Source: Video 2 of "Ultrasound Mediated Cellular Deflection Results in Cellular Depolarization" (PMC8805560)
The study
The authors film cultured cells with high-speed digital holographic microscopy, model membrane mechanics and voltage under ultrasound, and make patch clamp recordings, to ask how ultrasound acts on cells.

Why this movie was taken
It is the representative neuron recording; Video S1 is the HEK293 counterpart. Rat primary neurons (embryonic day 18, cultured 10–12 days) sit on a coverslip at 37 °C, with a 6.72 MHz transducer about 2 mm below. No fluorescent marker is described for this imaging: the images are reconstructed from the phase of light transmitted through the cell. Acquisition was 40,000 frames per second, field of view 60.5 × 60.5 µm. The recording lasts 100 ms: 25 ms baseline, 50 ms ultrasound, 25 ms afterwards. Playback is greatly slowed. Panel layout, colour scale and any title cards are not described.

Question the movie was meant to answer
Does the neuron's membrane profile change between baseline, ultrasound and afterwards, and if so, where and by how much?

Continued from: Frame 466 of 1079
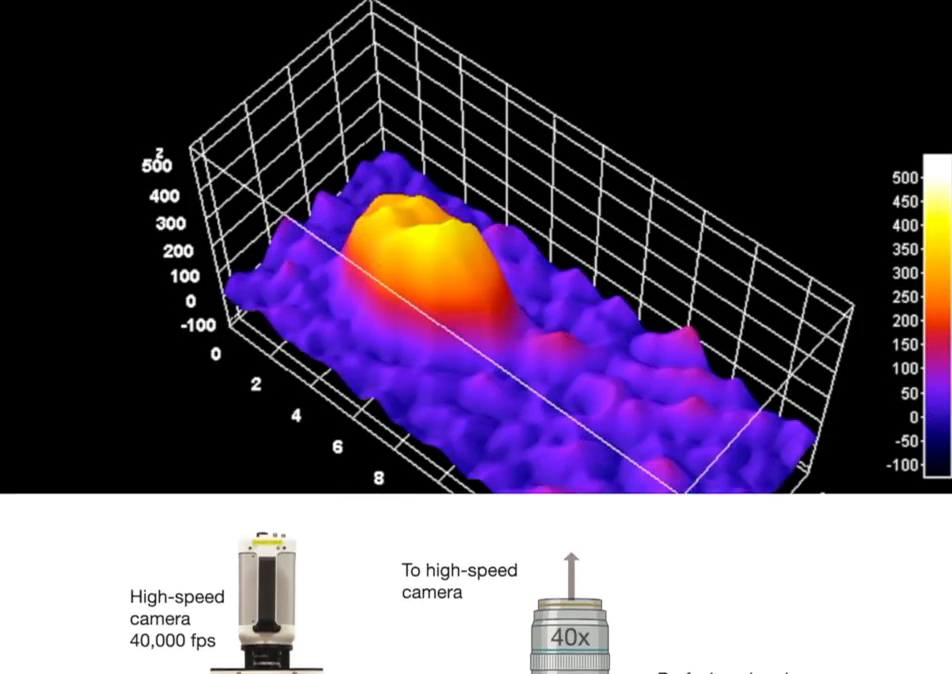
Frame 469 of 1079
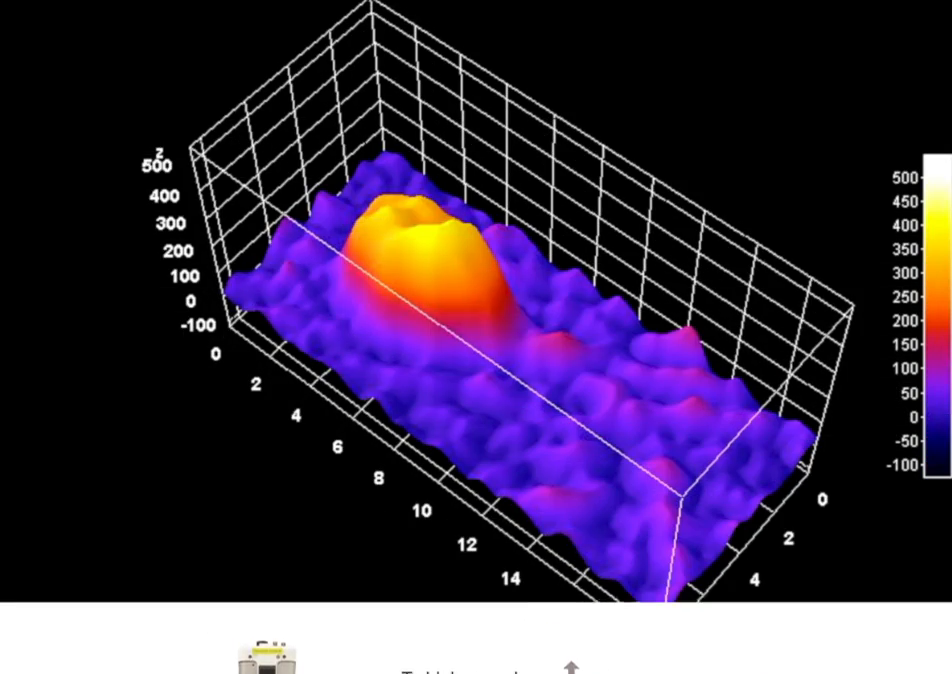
The neuron shows no deflection here: the soma's peak, uneven crest and smooth flanks stay fixed while the departing diagram exposes more of the plot, so this still cannot be called baseline or stimulation.

The newly exposed surface, farther from the soma, carries the same patchy relief, mostly near zero with isolated rises of roughly 100-150. No continuous ridge links these rises to the cell body, so background phase noise now seems likelier for many of them, although thin neurites or debris remain possible. This matters because, if the scale is in nanometres, that unevenness could exceed a small membrane deflection. A bump that stays constant would cancel when successive moments are compared, so the real limit is how much the surface fluctuates in time.

The long axis passes 14 units; if these are micrometres, this is a crop of the 60.5 µm field. Most of the axon and dendrites could then lie outside it, leaving this plot mainly a test of the soma.

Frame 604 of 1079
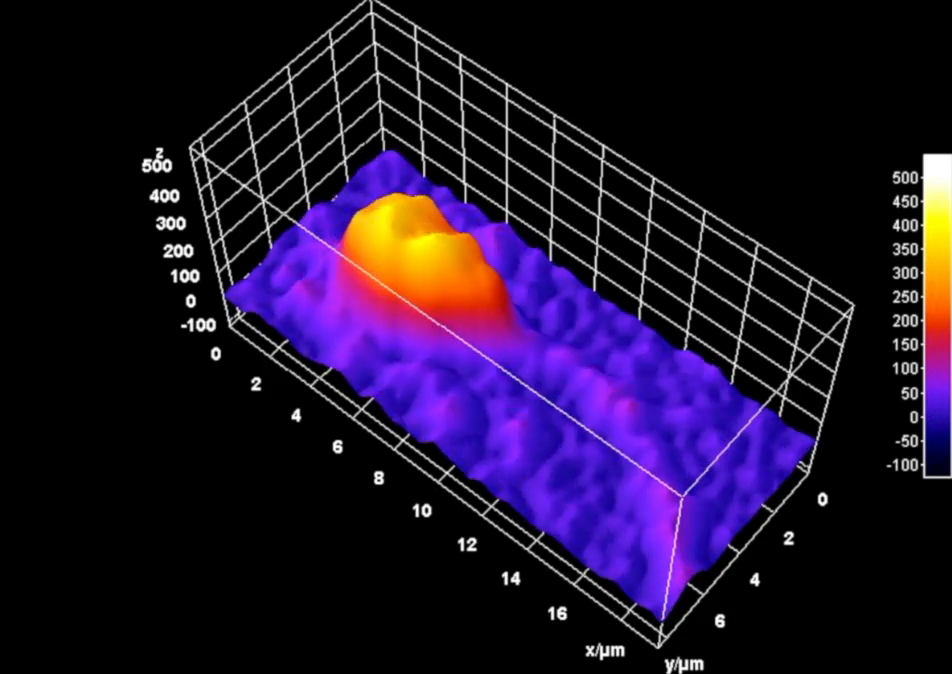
The neuron's recording is now playing, and its soma varies from moment to moment without a sustained deflection. Its crest changes between rounded, pointed and notched forms while the peak stays near 430 and the flanks barely move. Because the surface around it fluctuates too, membrane undulation cannot be separated from phase noise. At about 0.25 ms of recording per frame, roughly 17 ms have played by the end of this interval, and no stimulus marker shows, so this is probably the 25 ms rest.

The held opening view gives way to the moving recording in a single step. The scattered bumps and the fuller crest of that view vanish at the same instant, which is a cut between two moments of recording and not membrane settling, so the loss says nothing about whether the bumps were neurites or noise. During the moving part, a low ridge, roughly 100 high, runs from the soma's base toward the far end and persists. It is probably a neurite, so the earlier view that no process could be traced now needs revising.

The axes are confirmed in micrometres, making this a crop of about 18 × 7 µm around a small soma. Height still has no unit.

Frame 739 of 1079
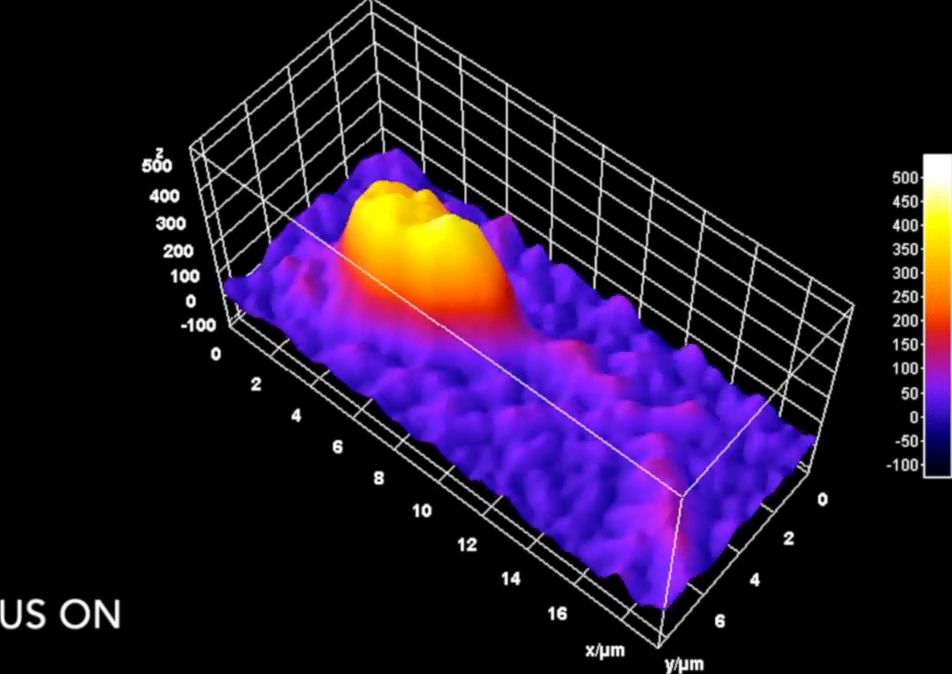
The neuron meets the ultrasound in this interval, and its phase relief jumps at onset. About 25 ms into playback, where the protocol places the start, the soma's crest leaps from about 430 to near 500 and is almost back within about half a millisecond; the stimulus label appears only about 3 ms later. Averaged over the crest the jump is about 45 units, but open surface around the cell rises too, by 0-20 units depending on place, so part of it is probably shared movement of coverslip, medium or focus. The peak was already present before onset, so the plot shows overall phase relief rather than change from baseline.

The soma then stays restless. Its moment-to-moment fluctuation is about twice the resting level, against roughly 1-1.6 times in the surroundings, and brief lifts of the crest recur several times. Relative to its surroundings the crest averages about 14 units above rest, and the shoulder facing the neurite fills in by about 40, more than most slow drift elsewhere.

Radiation force could be pushing the upper membrane against cortical tension while adhesions hold the base, which does not visibly spread. In protein-free bilayers, radiation force produces a damped oscillation at onset that overshoots the steady displacement (PMC3806737). The jump resembles that overshoot, but the shared background means membrane movement is not proven. A fall when ultrasound stops would strengthen the case.

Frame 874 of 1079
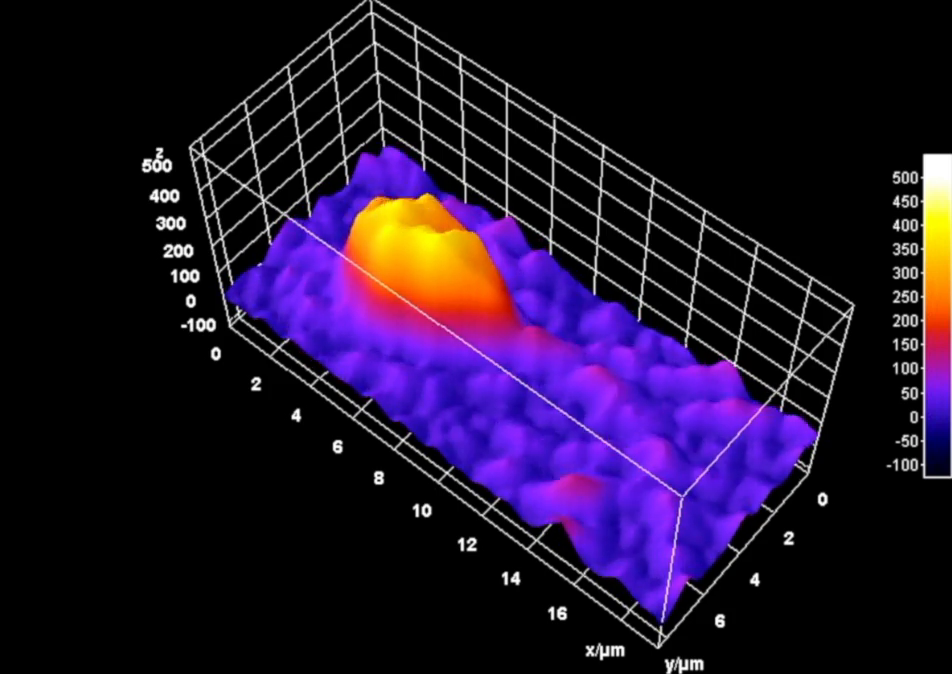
The neuron passes from ultrasound into recovery here, and its restlessness stops with the stimulus. Soma fluctuations stay about one and a half times the resting level through the rest of the exposure, then return to rest within about 1-2 ms of the 75 ms mark, as the label fades. The surface around the cell quietens at the same moment, so vibration of the whole chamber or light path explains at least part of this, and extra jostling of the membrane cannot be isolated.

The soma's average height does not recoil at offset. The crest lift has already faded to about its resting height above the surroundings while ultrasound is still on, and it stays there afterwards. The shoulder facing the neurite remains about 40 units higher after offset, so the reshaping outlasts the push. Creep of a loaded cortex could relax the crest early and hold the shoulder, but that is a guess; slow phase drift could do the same, since open surface away from the soma rises to about 150 late in the exposure and stays up.

The neurite still runs from the soma, though its height waxes and wanes. The soma's base holds its outline, which argues against detachment or rupture. There is also no steady phase loss, which in other neurons marks swelling by water entry because it dilutes the cell (PMC3269420).

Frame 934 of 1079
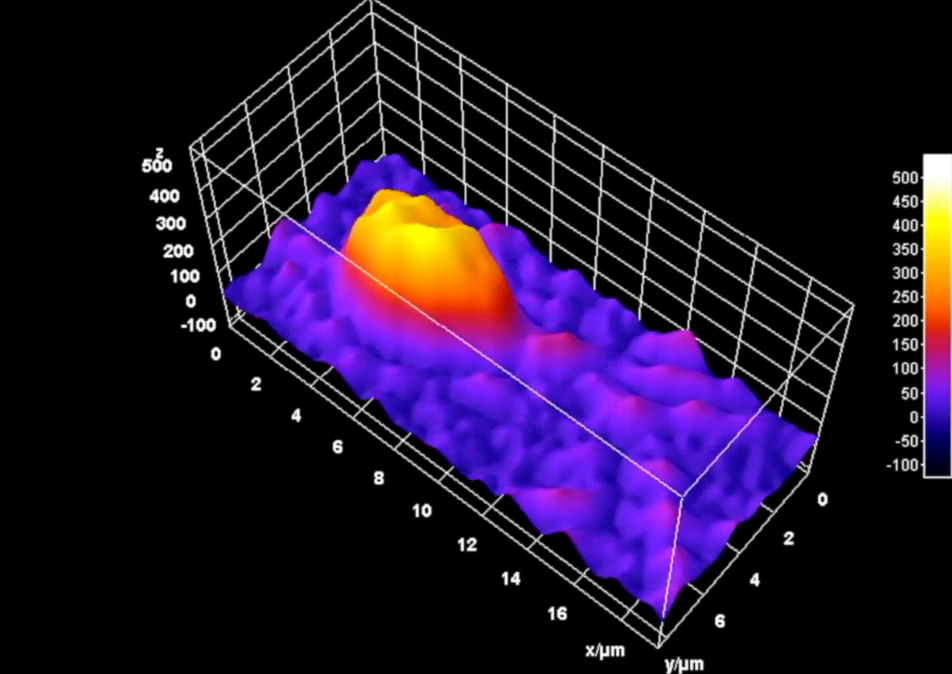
The neuron remains in recovery, with no delayed recoil of its soma. The crest keeps changing between notched and rounder forms at about 400-450, with fluctuations no larger than at rest, and the base holds. A viscous cortex could have let a lifted membrane settle late, but no steady fall appears, and the filled shoulder facing the neurite stays up.

The clearest change is in the neurite next to the soma, where a swelling builds to about 150 and persists while the soma does not visibly shrink. The same spot rose nearly as high for a moment during ultrasound, so what is new is that it lasts. All of recovery takes only 25 ms, and fast axonal transport at about 1 µm per second would move cargo only some 25 nm, so an arriving organelle is unlikely. Local membrane movement is possible, but drifting phase error seems likelier, since bumps of similar height build well away from the soma.

Together these bumps reproduce the pattern of the held view that opened the plot. That opening view was therefore probably taken from late recovery, and must not be used as the resting profile. Some of the bumps may be thin neurites, and averaging may not remove such slow drift.

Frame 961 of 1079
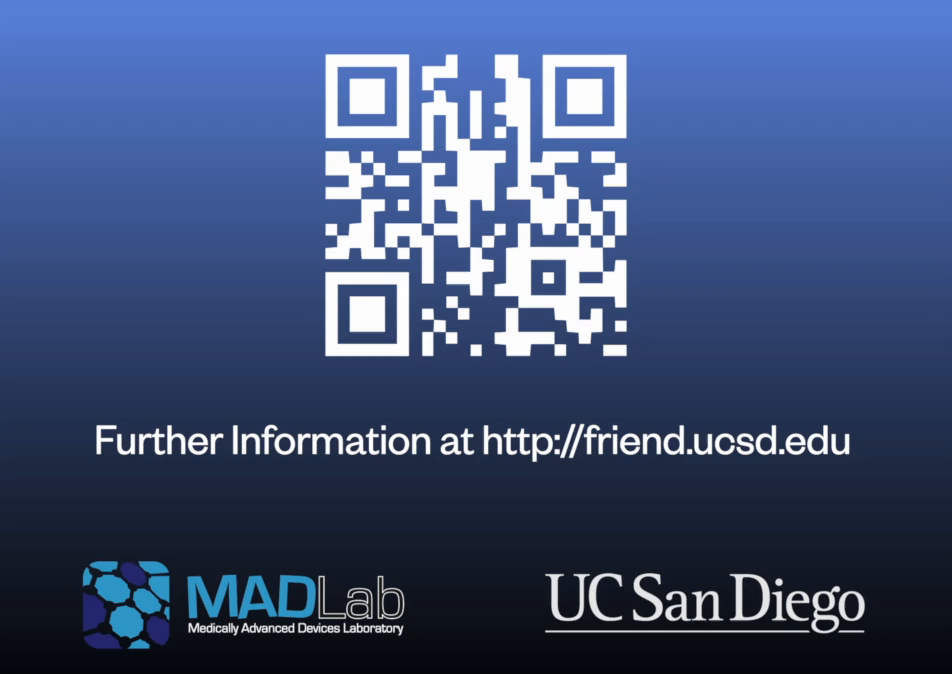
The neuron's recording ends here, with its soma still intact and no late recoil. Playback stops almost at once on a last view that is held until the closing card: the crest is again notched at about 400-450, the base has not moved, and the swelling beside the soma and the more distant bumps remain. The stillness is a held image, not a quiet membrane, and longer-term recovery or injury is not tested.

Across the movie, one feature does follow both onset and offset: the size of the moment-to-moment fluctuation, which jumps at 25 ms, stays raised during ultrasound and falls back at 75 ms. It rises about twofold on the soma and about one and a half times around it, so acoustic vibration reaches the whole field, and any extra share belonging to the membrane is modest and unproven. The average shape behaves differently. The crest rises early and relaxes before offset, and the filled shoulder does not reverse.

If height is optical path in nanometres, the roughly 50-unit crest jumps would need over 1 µm of real thickness change, using the index difference assumed earlier, which is unlikely from membrane alone. A smaller deflection remains possible; showing it would need averaged phase with the background removed, and linking it to depolarization would need the patch clamp recordings.

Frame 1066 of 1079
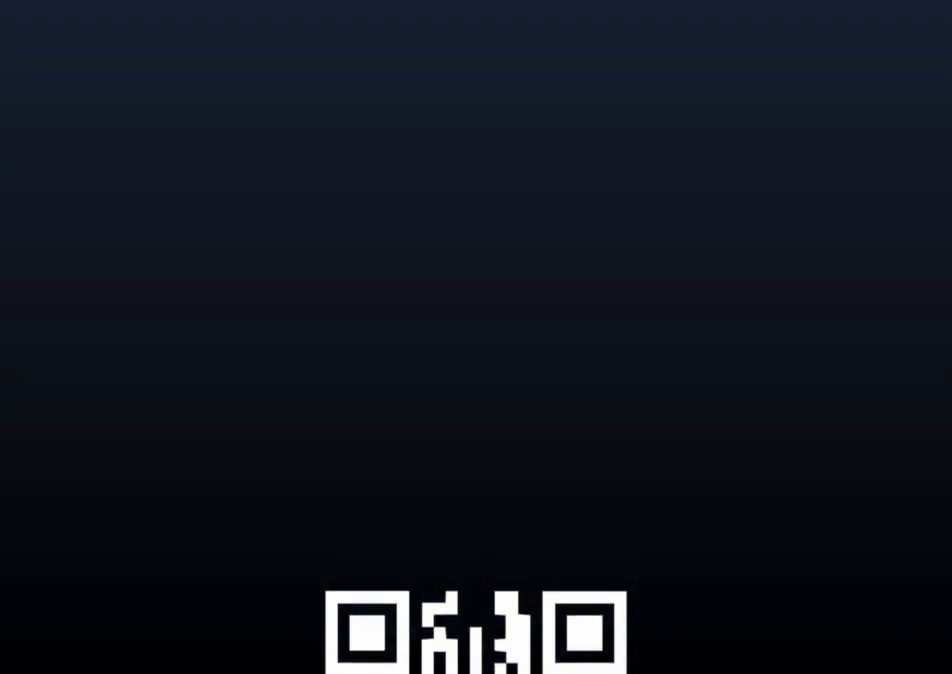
The neuron is no longer on view, so this interval adds nothing about its membrane. The closing card only slides away and darkens, and no cell data return before the movie's end.

The answer to the movie's question therefore stays where the last note left it: the soma kept its overall form, jumped briefly at onset and fluctuated more while ultrasound was on, but no sustained deflection reversed at offset. That stability has limits as evidence. In other work, actin remodelling and calcium-driven shape changes usually take seconds or longer, so a 100 ms recording would probably miss them even if ultrasound had triggered them. What it could catch is the fast, passive give of membrane and cortex, and here any such movement is mixed with a disturbance shared by the surroundings. Whether a small deflection shifts the voltage enough to reach spike threshold cannot be judged from this cell.

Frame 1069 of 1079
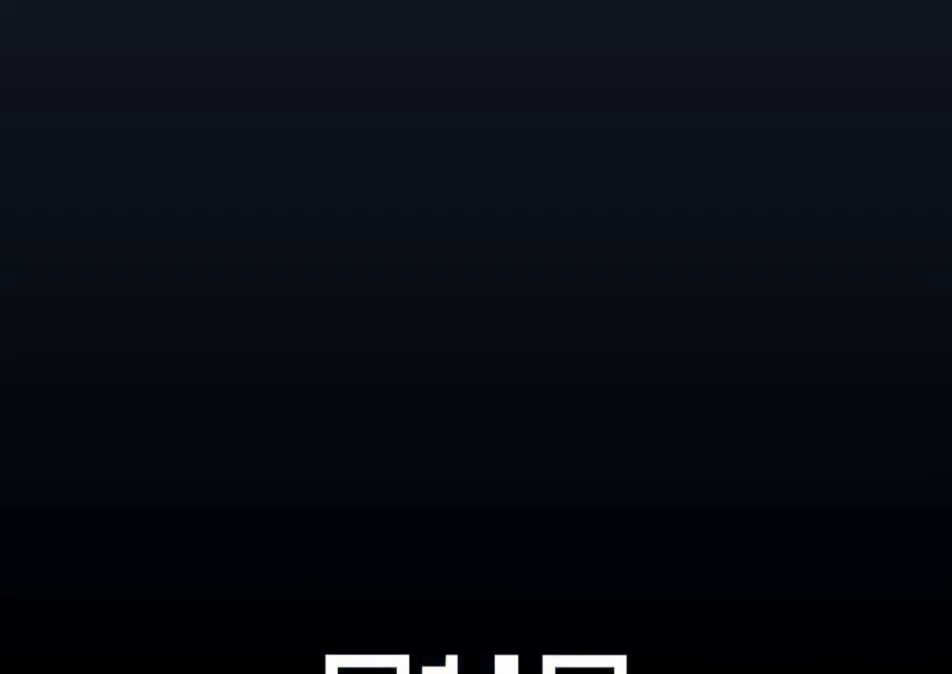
The neuron is still off screen, and only the closing card slides further out of view, so nothing new is learned about its membrane. The earlier reading stands: the fluctuations follow the ultrasound, but no sustained deflection of the soma does.

One limit remains. This is a single soma, and how far a membrane yields to the same push probably differs between neurons, with cortical tension, spare membrane and adhesion to the coverslip. Repeating the stimulus and averaging could bring a small deflection out of the phase noise, but only if the cell returned to the same mechanical state each time. In other work, stretched cells can soften transiently as their cytoskeleton fluidizes and then gradually resolidify (PMC2917357), so closely spaced pulses might not be equivalent. This movie cannot test that.

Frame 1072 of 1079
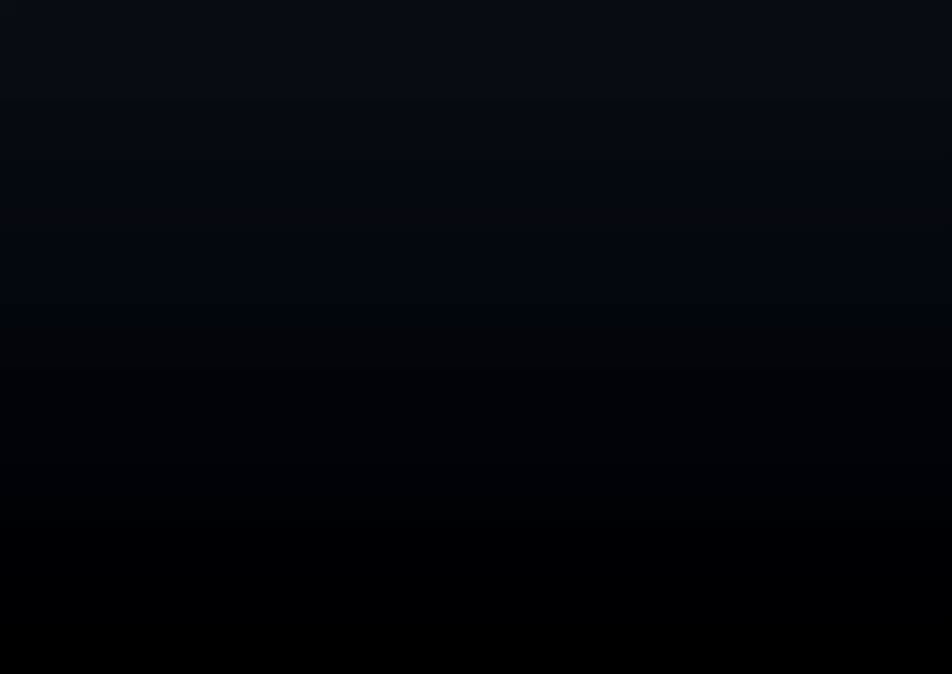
The neuron stays off screen while the closing card leaves and the background darkens, so this interval shows nothing new about its membrane. The reading is unchanged: the soma kept its overall form through ultrasound, and what rose at onset and fell at offset was fluctuation shared with its surroundings.

A useful control, not shown here, would be to repeat the exposure on a chemically fixed neuron. Aldehydes crosslink the cortex and cytoplasmic proteins and make cells much stiffer, so a true deflection of membrane and cortex should shrink. Phase changes from warming of the medium or vibration of the coverslip should largely remain. Loosening actin in a living neuron should probably do the opposite and enlarge the deflection, if cortical tension is what resists the push.

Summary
A neuron's membrane bears ultrasound together with the actin-spectrin cortex and the adhesions holding it to the coverslip. A net push should deflect the freer upper membrane against cortical tension. If that altered membrane area or thickness, capacitance would change and could briefly shift the voltage; in protein-free bilayers radiation force does this by less than 1% (PMC3806737).

Titles and a setup diagram fill the movie until about frame 457, when a small soma, roughly 6-7 µm across, appears as a phase-relief peak of about 430 (no unit shown). This first view is held still and matches late recovery, so it is not the resting profile. The recording plays from about frame 537 to 935, near 0.25 ms per frame. At rest the crest flickers and a low ridge, probably a neurite, leaves the soma's base. At 25 ms (frame 637) the crest leaps to near 500 and is almost back within about half a millisecond. Fluctuations then stay raised until 75 ms (about frame 837) and return to rest within 1-2 ms. The crest's average height rises slightly in the first half of the exposure and relaxes before offset. The shoulder facing the neurite fills in and stays so. A swelling beside the soma builds by frame 934. The soma's base keeps its outline, so no detachment or rupture is visible.

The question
The movie answers partly. The phase profile does change with ultrasound: a sharp jump at onset, then about twofold larger moment-to-moment fluctuation on the soma, ending at offset. The surroundings also become about one and a half times more restless, and much of the open surface joins the onset jump (0-20 units, against about 45 averaged over the crest). Movement of coverslip, medium or focus therefore explains at least part, and the membrane's own share is not isolated. In the companion HEK293 movie, fluctuation likewise rises over cells and bare surface after the label appears. For sustained deflection, the best candidates are an early crest lift of about 14 units above its surroundings and a shoulder rise of about 40. The first fades before offset and the second does not reverse, so neither is clearly an elastic response. The authors' title states that ultrasound deflects the membrane and so depolarizes the cell; voltage is not measured here.

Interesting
1. The onset jump is larger on the soma than around it (frame 637). It could be an overshoot of the membrane to a sudden push, as in model bilayers, or a jolt of the chamber scaled up by the thicker cell; confidence that membrane movement contributes is low to moderate. Repeat with fixed neurons and with ramped onsets; a jolt should survive fixation but shrink with the ramp, whereas a membrane overshoot should shrink with both.

2. The shoulder facing the neurite rises by about 40 units early in ultrasound and stays up through recovery. Cortical creep could leave such a lasting change, but by recovery slow phase drift elsewhere can be as large, so confidence in a biological cause is low. Record sham exposures and longer recoveries, and image a membrane dye alongside phase.

3. The neurite beside the soma swells to about 150 during recovery (frames 874-934) without visible soma shrinkage. The same spot briefly rose nearly as high during ultrasound, and distant bumps build too, so drift is likelier than a delayed cytoskeletal response. Repeat trials and ask whether the swelling returns at the same place and delay.

